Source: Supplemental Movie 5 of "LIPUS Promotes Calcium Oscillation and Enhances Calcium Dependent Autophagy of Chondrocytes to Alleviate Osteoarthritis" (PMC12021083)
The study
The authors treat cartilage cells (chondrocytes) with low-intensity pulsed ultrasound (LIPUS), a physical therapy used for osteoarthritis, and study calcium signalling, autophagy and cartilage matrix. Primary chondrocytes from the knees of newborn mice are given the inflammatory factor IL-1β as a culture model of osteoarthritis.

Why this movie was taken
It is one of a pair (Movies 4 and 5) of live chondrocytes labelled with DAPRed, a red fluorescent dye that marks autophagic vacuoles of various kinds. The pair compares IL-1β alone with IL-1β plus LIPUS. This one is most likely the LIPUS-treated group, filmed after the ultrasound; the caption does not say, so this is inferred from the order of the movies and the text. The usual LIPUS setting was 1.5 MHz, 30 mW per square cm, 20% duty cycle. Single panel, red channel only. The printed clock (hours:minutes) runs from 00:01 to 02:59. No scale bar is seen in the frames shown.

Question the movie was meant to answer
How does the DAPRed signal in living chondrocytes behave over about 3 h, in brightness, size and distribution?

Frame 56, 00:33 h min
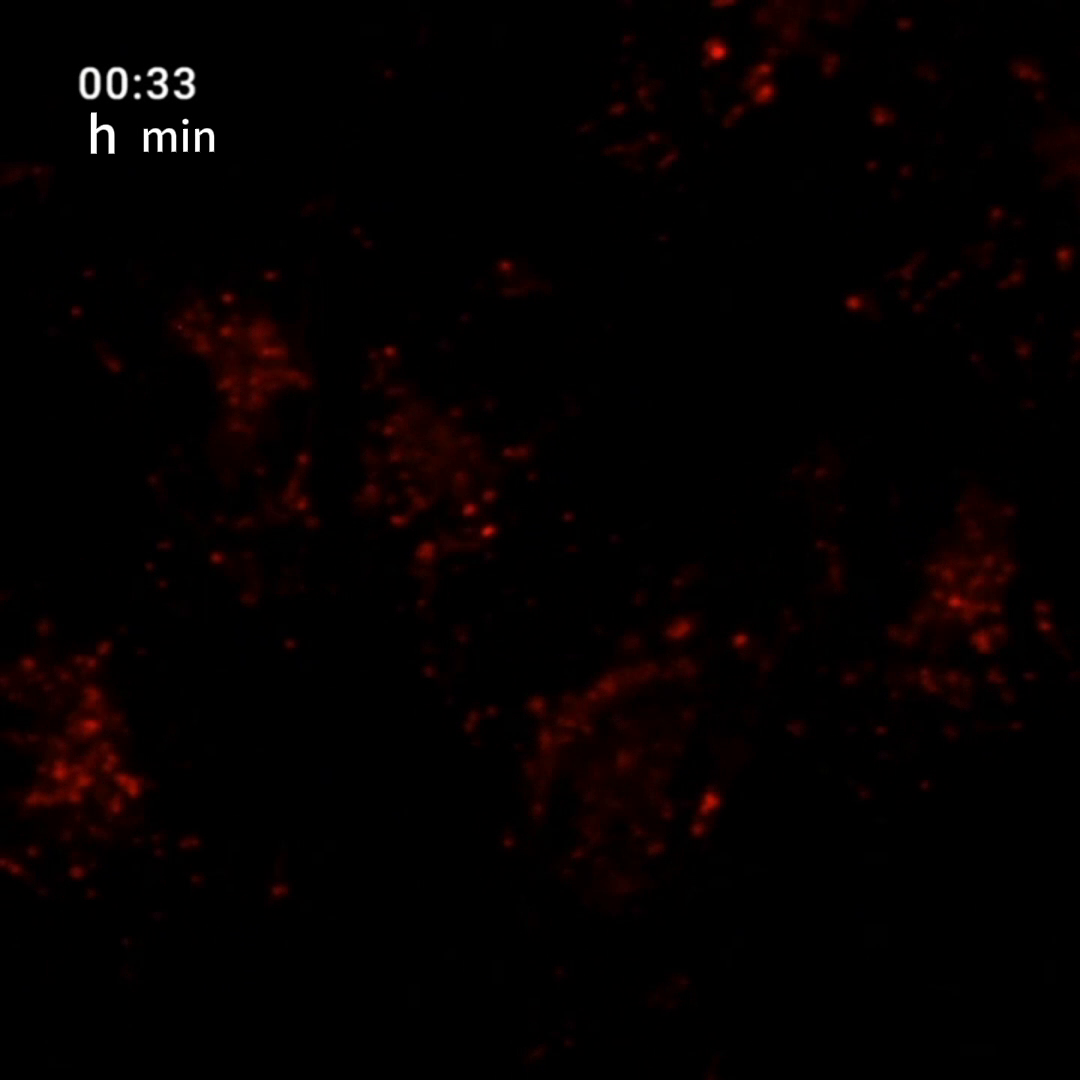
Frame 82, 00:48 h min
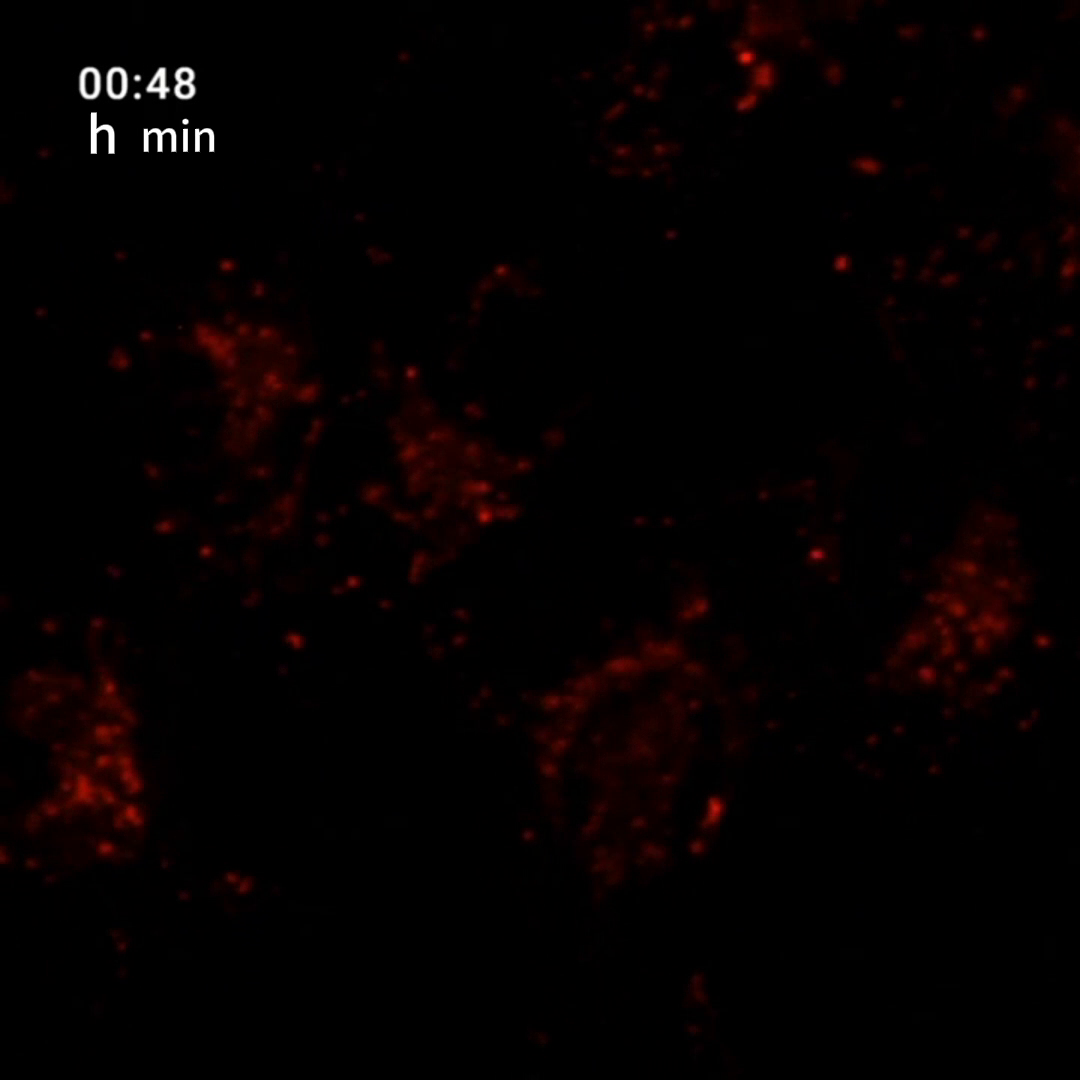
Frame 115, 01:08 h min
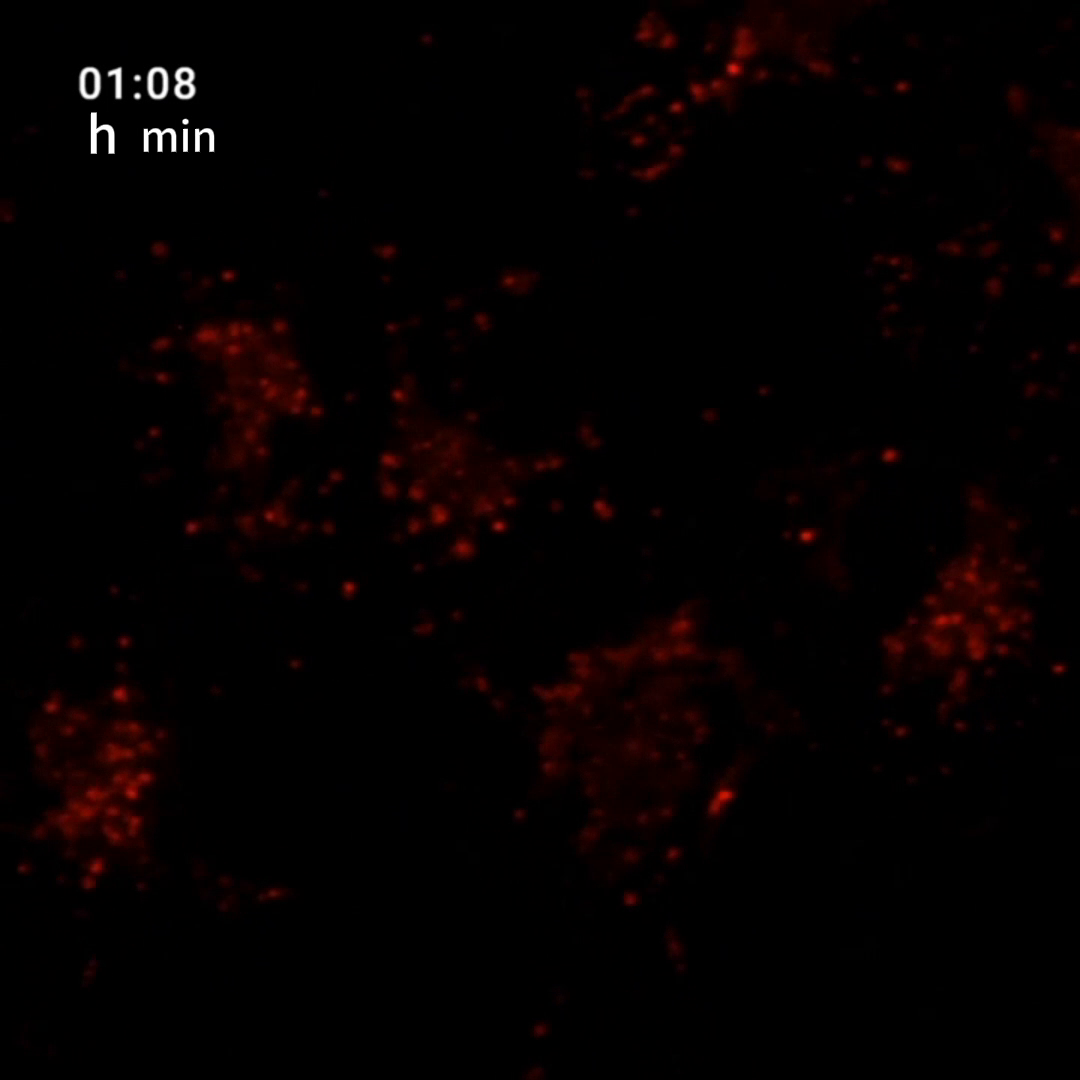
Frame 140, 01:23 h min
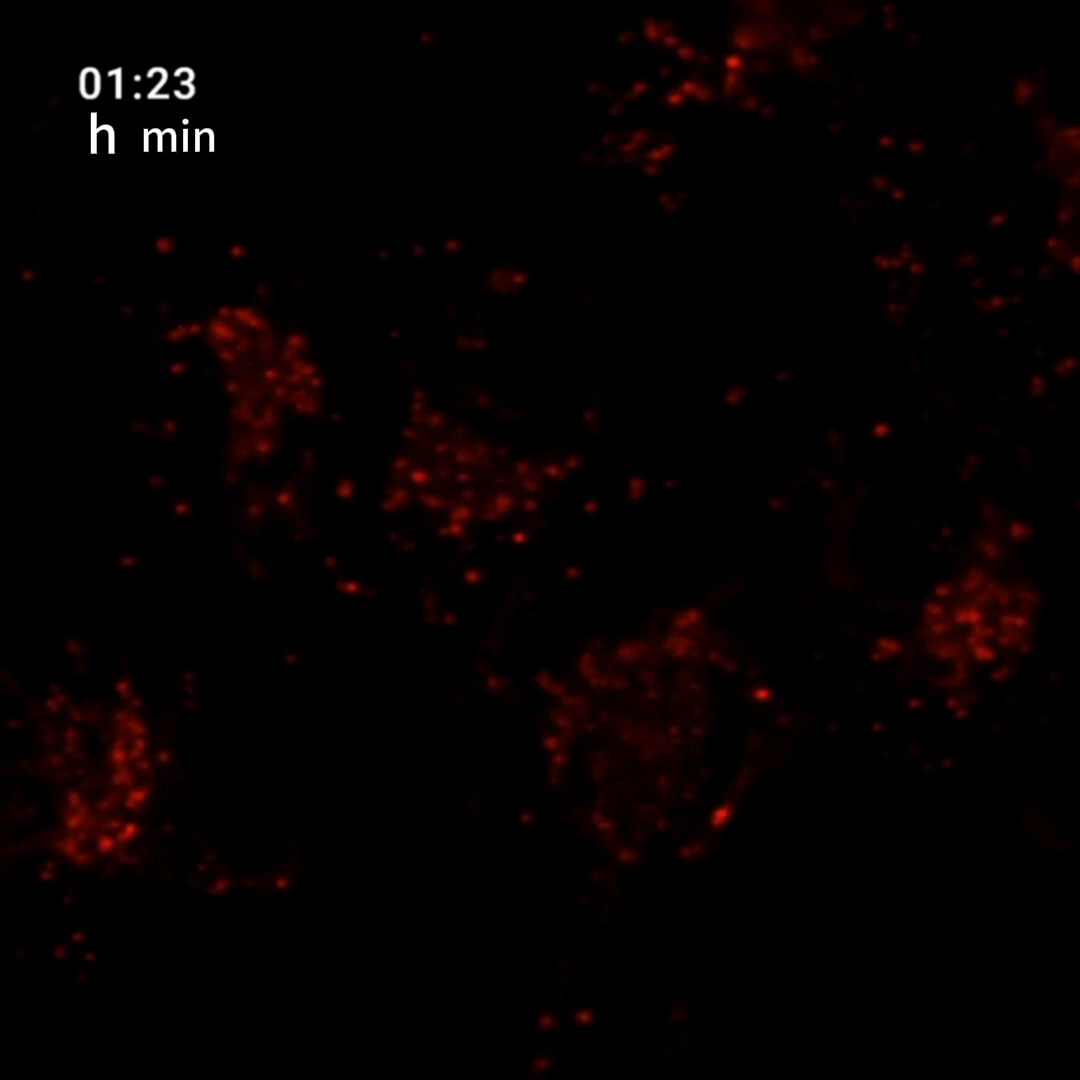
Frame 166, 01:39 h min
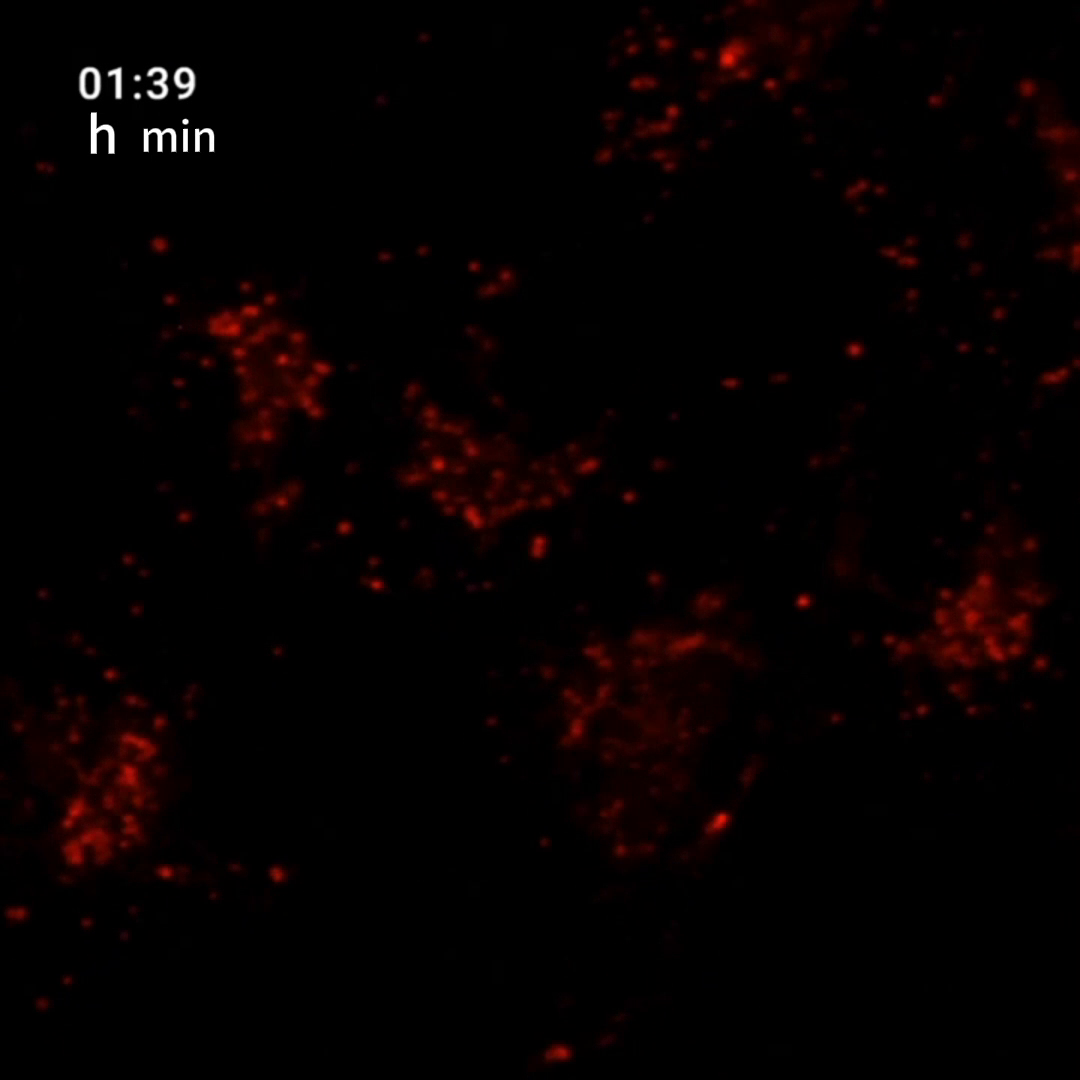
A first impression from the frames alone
Vacuoles brighten steadily without getting wider, then level off while traffic continues. Seen: puncta in every main cell become clearly brighter between about 00:30 and 02:15. The notes put the rise at roughly twofold, with little change in width or countable number, followed by a near plateau. Traffic goes on through the plateau, so brightness and motility are uncoupled. Established: DAPRed marks vacuoles before and after lysosome fusion, and bleaching would dim them. Inference: existing vacuoles gain labelled membrane or retain dye, rather than many new vacuoles forming. This could reflect delayed maturation, blocked degradation, tighter packing or slow dye partitioning. A gain and then saturation after LIPUS would be notable if untreated cells lack it.

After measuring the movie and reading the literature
Autophagy dots brighten with or without ultrasound
In one film of ultrasound-treated cartilage cells, dye-marked autophagy vesicles roughly doubled in brightness in all six cells without widening and mostly kept brightening; in the one untreated film the brightest vesicles gained too, but typical vesicles gained less and more unevenly, so neither the cause nor an ultrasound effect is settled.

What is untested comes first. No dye washout, autophagy-deficient cells, z-stack or second field exists for this movie, so the cause of the brightening is not shown.

Cartilage cells given IL-1beta and then ultrasound were filmed for three hours with DAPRed, which marks autophagic vacuoles. The first reader saw vacuoles brighten about twofold without widening, then level off while traffic went on.

The brightening is real in 6 of 6 cells, 1.6- to 2.4-fold for the brightest vacuoles. Vacuoles standing alone brighten too, and their width falls slightly, by a measure that responds to deliberate blur. Two things count against simple loading of existing vacuoles: the number of vacuoles also climbs during the first ninety minutes, and single tracked vacuoles brighten significantly only from frame 121 on.

The plateau fails as a general statement. After 02:13 four of six cells still climb and two cannot be told from flat. Speed is constant throughout, but without a common plateau there is no uncoupling to explain.

The partner movie without ultrasound is the key comparison, and it cuts both ways. Its brightest vacuoles also double and its field average then flattens. That goes far towards the refutation the first reader named, and against the paper's phrase 'without significant change'. Yet its typical isolated vacuole gains only 1.14-fold against 1.93-fold with ultrasound. Its total signal falls by 20% while the treated total rises by 33%, and its cells disagree: late on, two rise, one is flat and two fall. Some of its brightest pixels clip, which may exaggerate its levelling.

I still favour, at 0.45, a process common to both dishes as the source of most of the gain: dye moving out of the diffuse haze, which falls in both, into vacuoles after a 30-minute loading, plus basal autophagy. Related dyes light up in autophagic membrane. The rising treated total is evidence against pure redistribution. An ultrasound effect on top, at 0.3, is the main rival, and focus or settling into the plane, at 0.15, is next. A display change is unlikely because cells diverge in the same frames.

The paper reports the brightening and clustering and shows stills in Fig 3I, without plotting DAPRed in anything I could read. It says vacuoles enlarge; I could not measure that. DAPRed settling near twice control is known in A549 cells, over 8-24 hours.

What remains is a modest caution from one field per arm: in these cells bright DAPRed vacuoles gain signal without ultrasound, so brightness alone does not show an ultrasound response.

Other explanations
1) LIPUS-raised autophagy supplies most of the gain (authors' reading): 0.3. For: larger gain of typical puncta and of totals in the treated field; slope after 02:13 upward in 4 of 6 treated against 2 of 5 control cells; LC3-II at 2 h and BafA1 blots in the paper. Against: bright untreated puncta double; one field per arm, unlike cell shapes.
2) Focus drift or cells settling or rounding into the single plane supplies most of it: 0.15. For: isolated width falls 6%, early frames look soft, haze falls and total rises. Against: most of the width fall is over by about 01:10 while brightness continues to rise.
3) Display gain or contrast: 0.05. Global gain would lift haze, which falls; A is flat while C climbs in the same frames.
4) Other (blocked degradation, tighter packing): 0.05. Packing: cluster radius falls in A, B and D, little in C, and not in E or F, and isolated puncta brighten. Blocked degradation is untested here.
Bleaching has the wrong sign. Clipping: the control has about 50-100 pixels at or above 250 per sampled frame after about 01:05, which may flatten its very brightest puncta and so exaggerate its plateau; the control's isolated median, far below clipping, is also flat late (-4.2/h, -8.5 to 0.2).

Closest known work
Nearest: PMC12021083 (source, opened): same movie, brightening and clustering after LIPUS. Left as new: numbers, constant width, no common plateau, partial rise in the control; a correction of detail, not a new phenomenon.
PMC10373127 (passages opened): DAPRed in live A549 cells rises to a steady state about twice control at 8-24 h under rapamycin or nanoparticles. Same dye, rise then steady state; differs in cell, stimulus, chloroquine-corrected whole-cell volume, time scale and a flat control.
PMC5947577 (passages opened): DALGreen and DAPGreen light up in autophagic membrane; DAPGreen then stays almost constant. Related dyes, not DAPRed.
PMC10943805 (passages opened): LIPUS, IL-1beta and autophagy in chondrocytes by blots and tandem LC3 in fixed cells; no DAPRed movie found in the passages.
PMC4906411, PMC7010707 (not opened): perinuclear movement of autophagic vacuoles.

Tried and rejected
Whole-frame mean (3.9 > 5.8): diluted by haze and black clipping. Nearest-neighbour motility: set by crowding, replaced by linking. Static patch in Movie 4 as gain reference: 11.5 > 0, near black clipping, not useful. First width metric replaced by isolated puncta with a blur control. Frame 1 excluded from the fits: blocky compression. My first claim that untreated vesicles gain 'nearly as much' and clearly level off was narrowed after the per-cell test: true of the bright puncta and the field average only.

